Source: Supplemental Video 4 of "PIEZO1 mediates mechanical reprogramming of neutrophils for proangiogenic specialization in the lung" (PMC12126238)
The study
The authors film neutrophils inside the blood vessels of living, anaesthetised mice, and test whether mechanical sensing through PIEZO1 affects how these cells behave and which genes they express.

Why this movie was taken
It compares lung neutrophils with and without the channel. Left panel: WT (Piezo1 fl/fl, Salsa6f). Right panel: Piezo1-cKO (Piezo1 deleted with Vav1-Cre, which acts in blood-forming cells generally, not only neutrophils; Salsa6f). Salsa6f joins tdTomato (red, a reference) to the calcium sensor GCaMP6f (green, brighter when calcium rises). Anti-Ly6G antibody was injected to identify neutrophils. White outlines appear to mark the tracked neutrophils; the paper does not explain them. The lung is also autofluorescent, so not all red is neutrophil. Calcium imaging used 6 µm z-stacks (3 µm steps) every 5 s; the printed clock runs from 0:00:00 to 0:13:55. Scale bars are shown, length not stated.

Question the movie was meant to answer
Do the movement, shape and calcium signals of lung neutrophils differ between WT and Piezo1-cKO mice, and if so how?

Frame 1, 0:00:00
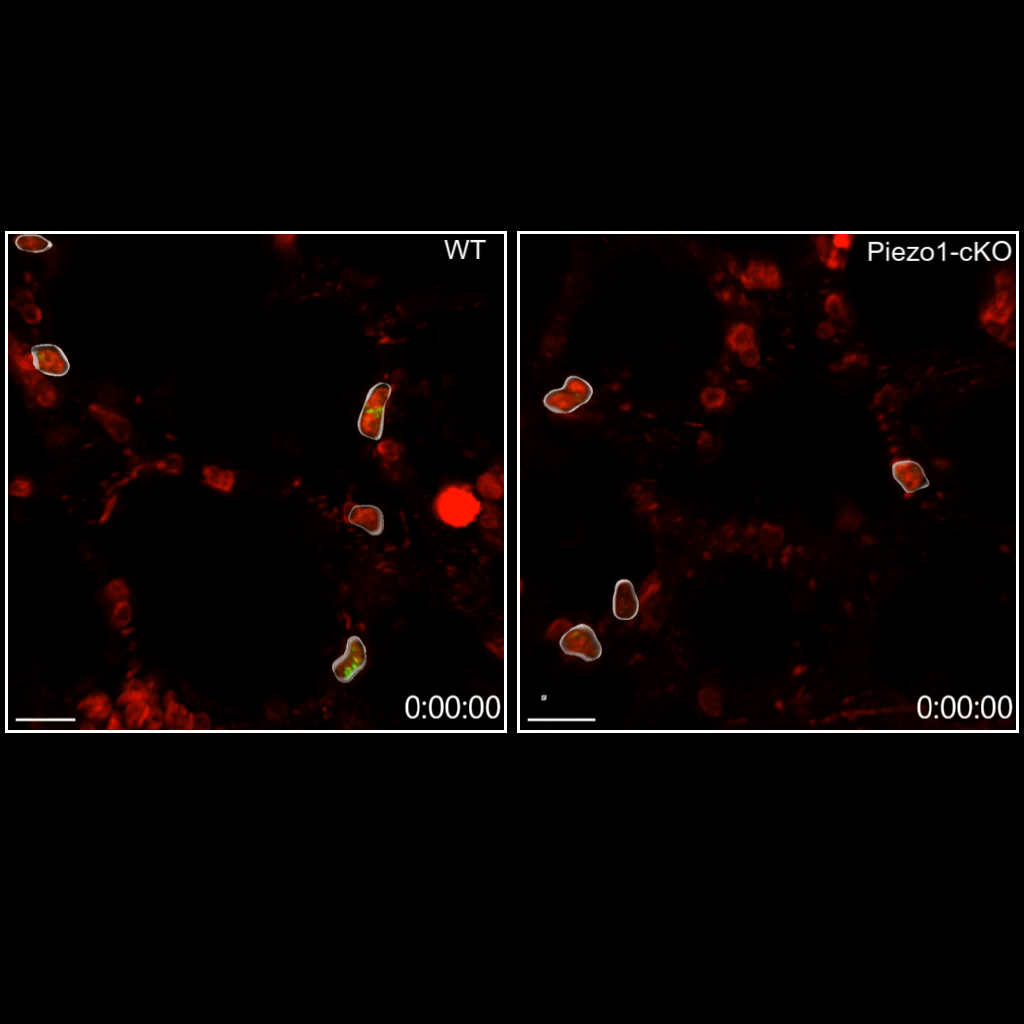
The lung's air sacs, the large dark spaces here, are separated by thin walls packed with capillaries, many of them narrower than a neutrophil. Neutrophils therefore have to deform to pass and often pause, forming a pool held within the lung vessels. Squeezing, flow and adhesion all load the membrane. In other cells, PIEZO1 opens under membrane tension and admits calcium, which can act on the cytoskeleton, adhesion and gene expression. Deleting it tests whether neutrophils use this route while lodged or crawling, although Vav1-Cre also removes it from other blood cells.

At the start, the outlined neutrophils sit along the walls between airspaces in both mice. Several are elongated or bent, including a two-lobed Piezo1-cKO cell, as expected for soft cells confined in narrow vessels, so deformation clearly does not require the channel. Two of five WT neutrophils show distinct GCaMP6f-channel signal, one in a band across its middle and one toward one end. These could be local calcium rises or a brief rise caught partway through a scan. They could also be autofluorescent wall tissue, because this channel is shown only inside the outlines. The four Piezo1-cKO cells show only faint signal over their tdTomato. That fits less calcium entry without PIEZO1, but one moment in a few cells cannot establish it, and movement cannot yet be judged.

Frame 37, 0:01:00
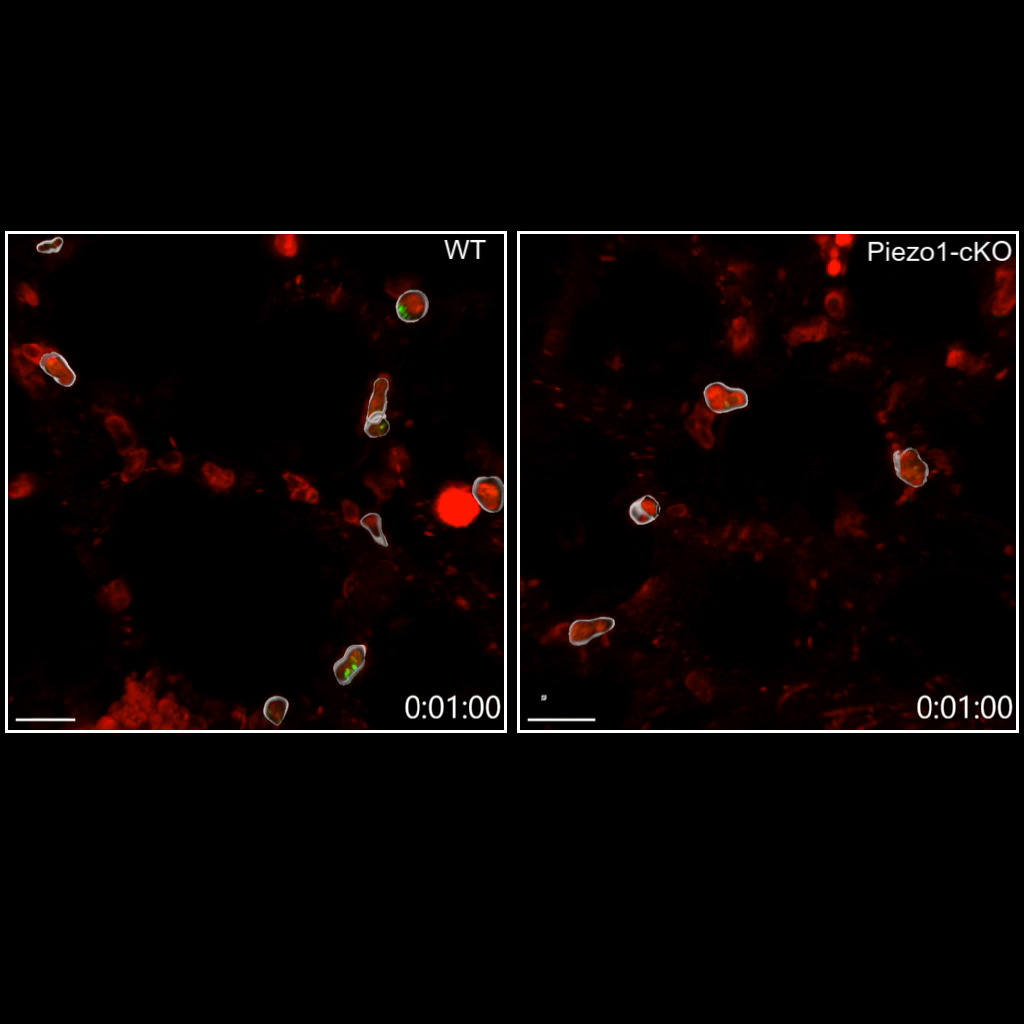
Neutrophils in these capillaries are behaving in two ways: some stay lodged while reshaping, and others come and go within 10-20 s. All five initial WT cells remain near where they were, and a rounded newcomer arrives by 0:00:25 and stays. In the Piezo1-cKO lung, two of four hold position. The two-lobed cell is gone by 0:00:15 and other cells appear only briefly, although one arriving by 0:00:35 stays. Such abrupt turnover is too fast for typical crawling, so blood flow probably carries these cells, or they leave the thin imaged slice. The numbers are too small to show that losing PIEZO1 weakens retention.

Shape change does not need PIEZO1: a resident Piezo1-cKO cell draws out into a narrow-ended form, and the retained newcomer bends and becomes lobed.

Two WT GCaMP6f signals last most of the minute, in the lower cell and in the mid-wall band, so neither is a single brief rise caught mid-scan. The band is lost only at 0:01:00, as a second body overlaps that cell. The WT newcomer also shows signal along one side. Piezo1-cKO cells are not all silent: arrivals at the left wall at 0:00:25 and 0:00:35 each carry a bright streak before vanishing, so local signals can appear without PIEZO1, whatever their source.

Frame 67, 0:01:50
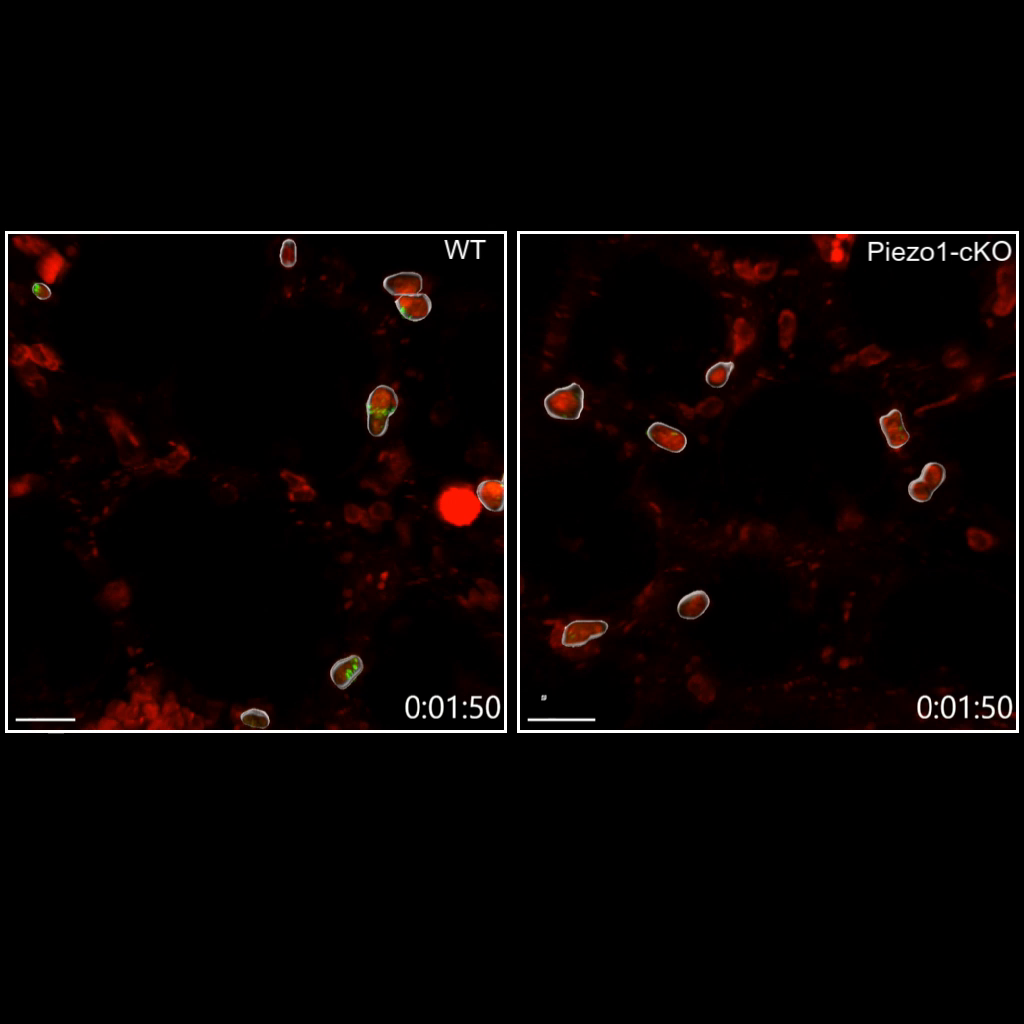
A neutrophil without PIEZO1 shows the first cell-wide calcium rise. The two-lobed cell behind the right-hand resident brightens throughout its body at 0:01:35, its GCaMP6f/tdTomato ratio going from about 0.21 to 0.50, and is mostly back, at 0.30, five seconds later. Its outline hardly changes, so no visible squeeze triggers it; stores or other channels could supply the calcium.

WT signals are local and sustained. The lower cell stays positive. The mid-wall band fades at 0:01:00 but returns by 0:01:15 at the same place in the wall, although two outlined bodies change shape and position there; by 0:01:35 it crosses one waisted body. A tight spot loading whichever membrane lies in it could do this. So could an autofluorescent wall fibre such as elastin, which fluoresces in lung tissue [PMC8311669], seen only where an outline covers it.

The right-hand Piezo1-cKO resident advances about one cell length along the wall between 0:01:00 and 0:01:20, in several small steps, then stalls, narrow and waisted. That pace suits crawling or a slow squeeze better than one push from flow. Retention does not look weaker without PIEZO1: outlined cells rise from four to seven, while three of the first five WT cells disappear.

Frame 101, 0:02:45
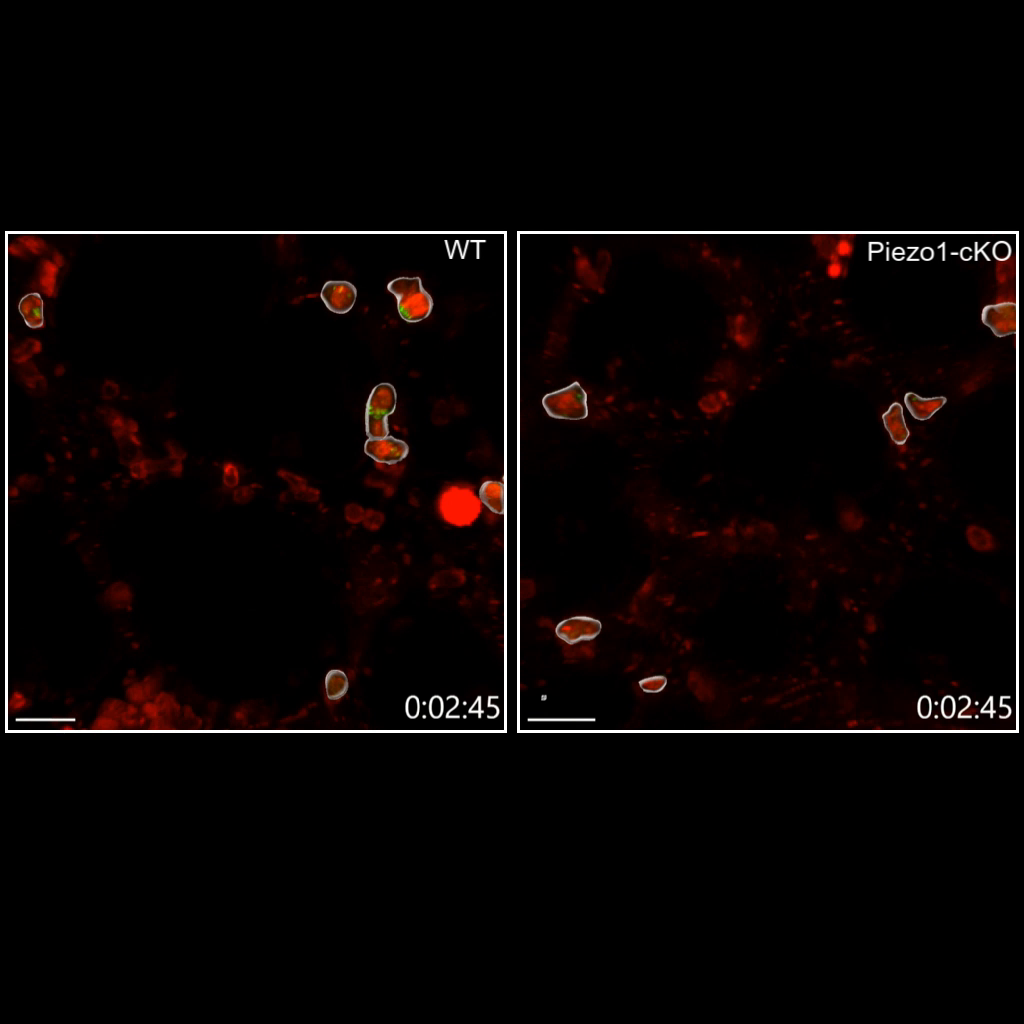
The lower WT neutrophil loses its sustained calcium signal within one scan, by 0:01:55, as its body shifts slightly off the place where that signal had sat. It stays faint while becoming smaller and rounder. Calcium clearance or an easing load on its membrane could explain this, and so could a source in the wall that the cell no longer covers.

Signal persists elsewhere in WT. The waisted mid-wall cell keeps its band, which does not move as the narrow lobe lengthens, and the upper-right cell stays positive along one side. A small upper-left cell keeps a bright double streak and enlarges around it by 0:02:40. By 0:02:30 a newcomer lodges against the mid-wall cell's narrow end and remains, probably held up in the same capillary segment, with only weak specks. Lodging alone therefore does not guarantee a strong signal.

Piezo1-cKO cells still show faint specks despite bending, waisting and tapering. The two-lobed cell that had seemed retained disappears between 0:02:05 and 0:02:10, as a tapering cell appears on the resident's other side; whether it slipped past is unresolved. Both lungs keep residents while others turn over, so a retention difference remains unsupported.

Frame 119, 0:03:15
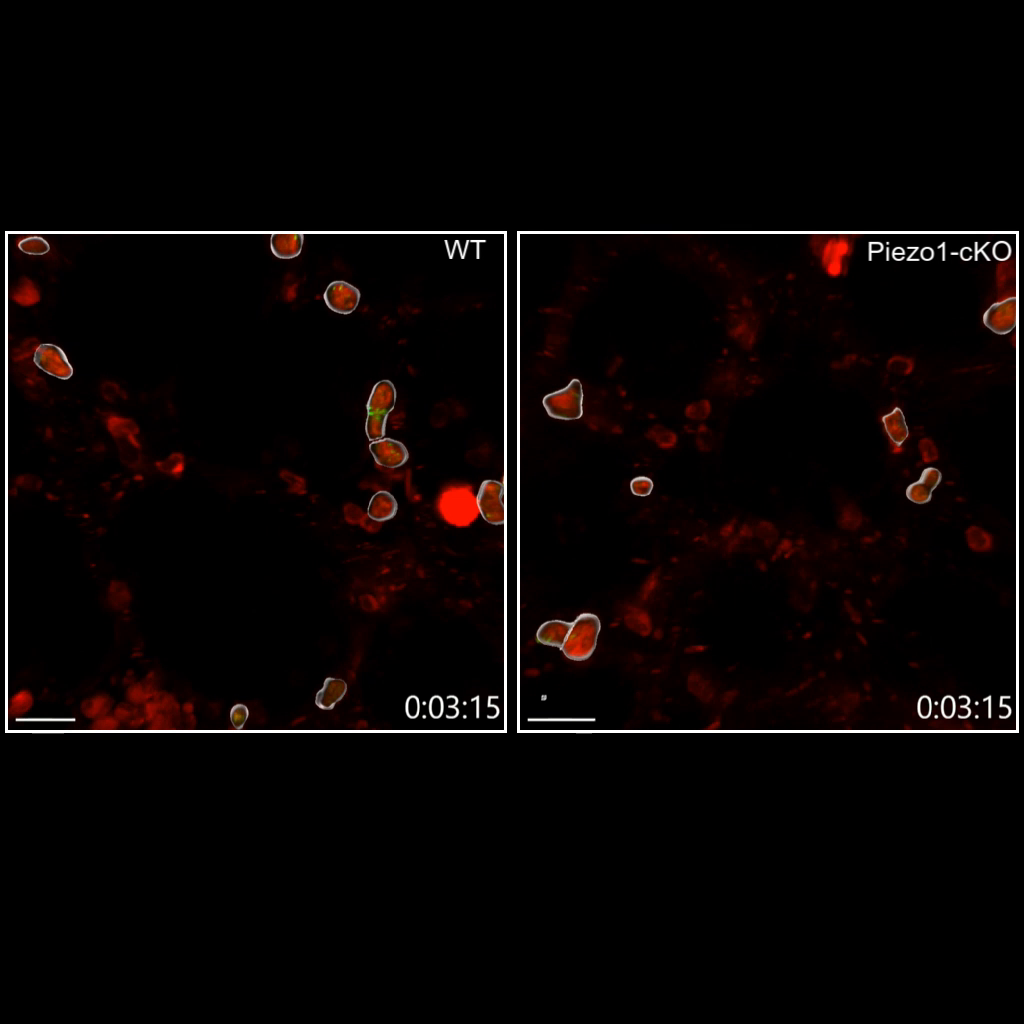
Strong calcium signal seems to belong to places as much as to cells. The left-edge WT neutrophil carries patches through 0:02:55, then hops more than half its path between 0:02:55 and 0:03:00, more than a cell length in all, and is signal-free where it stalls. The hop suggests blood flow pushing it until it wedges again, rather than steady crawling. Its calcium may have fallen as it was freed, or a source in the wall stayed behind.

The upper-right WT neutrophil keeps its edge patch while rounding up at 0:02:50, shrinks by 0:02:55 and is gone by 0:03:00. The waisted mid-wall cell keeps its band at the narrowing. Other lodged WT cells, including one just beyond the mid-wall pair by 0:03:10, mostly show faint signal. High calcium is therefore not general to lodged WT cells.

Without PIEZO1, a lower-left cell draws out a long thin extension by 0:02:55 with no strong calcium rise. Five seconds later only a compact cell is seen nearby; recoil or replacement are both possible. A newcomer beside the right-hand resident becomes lobed and stays, so extreme deformation and lodging still proceed without the channel.

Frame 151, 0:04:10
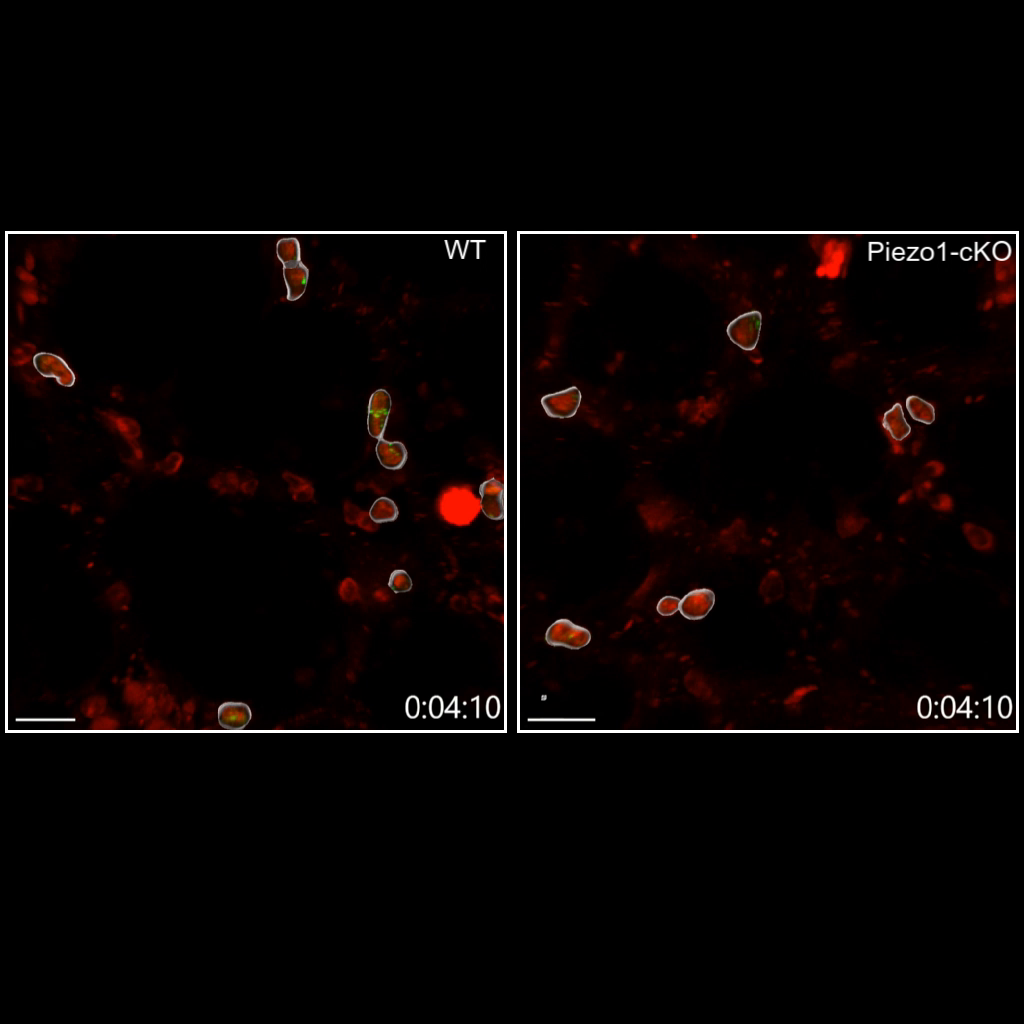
Another cell-wide calcium rise occurs without PIEZO1. In the lower-left pair one cell vanishes, and by 0:03:25 a neutrophil appears farther along the tissue. At 0:03:30 it brightens throughout its body, its GCaMP6f/tdTomato ratio rising from about 0.25 to 0.47, and it is back near baseline at 0:03:35 with little change in shape. Store release or another channel could drive it. Flow may have carried the cell from the pair, but replacement is possible. Its former partner becomes two-lobed. A neutrophil on the upper wall rounds, then broadens into a wedge, with a small edge patch at 0:03:55 to 0:04:10.

The WT mid-wall band stays at the same place in the wall while the cell's shape relaxes: by 0:03:35 its narrow lobe has shortened and its waist is largely gone. That weakens the link between the band and visible constriction. A newcomer lodges against the upper WT cell by 0:03:40 and shows a sharp spot at one edge from 0:03:45, while the left-edge cell bends in place with little signal. A WT cell at the lower field edge brightens by 0:03:30, though it is only partly in view. Lodging and reshaping continue in both lungs.

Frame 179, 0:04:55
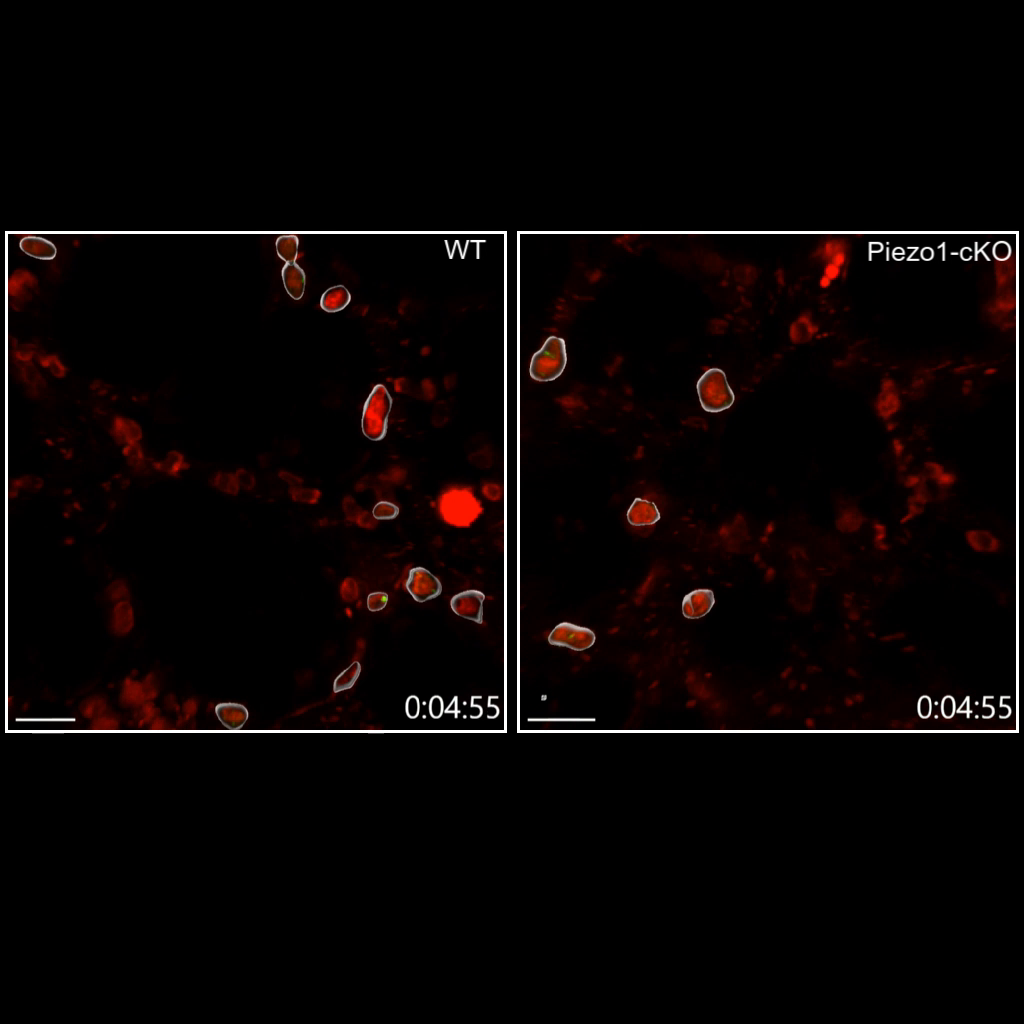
Cells move through the WT mid-wall site while its calcium signal stays in place. The band persists through 0:04:50, then at 0:04:55 a broader body, much brighter in tdTomato, lies there with no band. Its calcium channel is blank rather than low, so its calcium cannot be read, and a passing cell covering the site is as plausible as clearance. The cell wedged against the mid-wall one separates by 0:04:15; a smaller, rounder one sits farther along from 0:04:20 and is gone by 0:04:55, as if released into flow. Several outlined WT cells appear between 0:04:45 and 0:04:55, probably delivered by blood.

A small WT cell near the lower wall shows a cell-wide calcium rise at 0:04:15, lasting one scan, with little change in shape. Brief release from stores or a burst of entry would fit. A small cell nearby then carries a sharp spot from 0:04:40.

Without PIEZO1, the wedge-shaped cell stretches and jumps about a cell length by 0:04:15, losing its edge patch, then lodges again. A newcomer holds from 0:04:40, while both cells of the right-hand pair leave. A fresh arrival at the left edge shows a streak at the same place as the arrival of 0:00:35, so something fixed in the wall may set where that signal appears.

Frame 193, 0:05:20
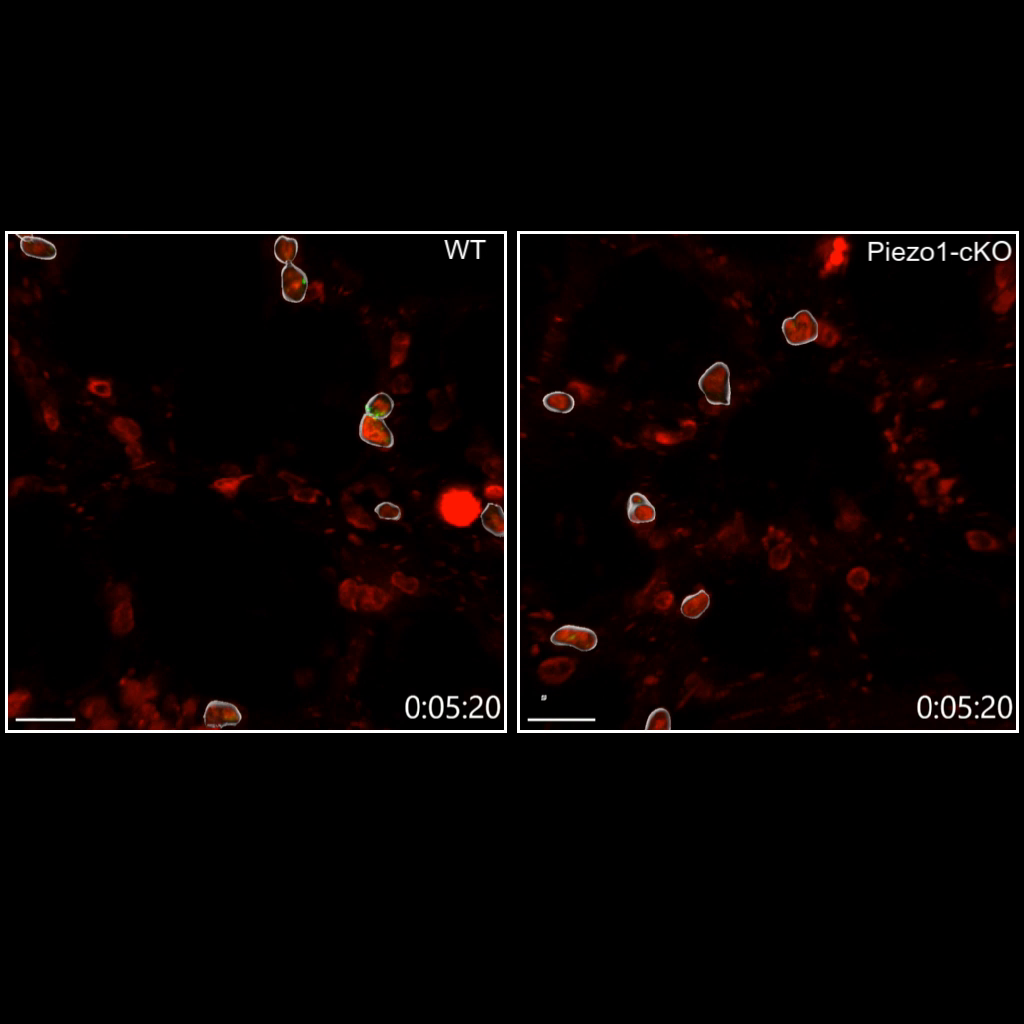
The WT mid-wall calcium signal is back at the same place by 0:05:00, as tdTomato returns to its usual level. A bright cell passing through or over that site probably hid it for one scan. From 0:05:10 two abutting bodies are outlined there, with the signal mostly in the upper one and, by 0:05:20, at their contact. The contact has moved to the signal rather than the reverse: the bodies rearrange while the band keeps its position. That points to something fixed in the wall, either a tight spot that loads each membrane lying in it or autofluorescent tissue showing through the outlines, more than to a cell junction.

WT signal also appears as small edge spots in the upper pair's lower cell, as it reshapes, and in a newcomer at the right edge. The spotted lower-wall cell and its neighbour leave by 0:05:10.

Without PIEZO1, four residents hold and two change shape, one becoming lobed, with only faint specks. Several others pass through within 5-10 s. The WT signal still rests largely on one mid-wall site, so it says little yet about the genotypes.

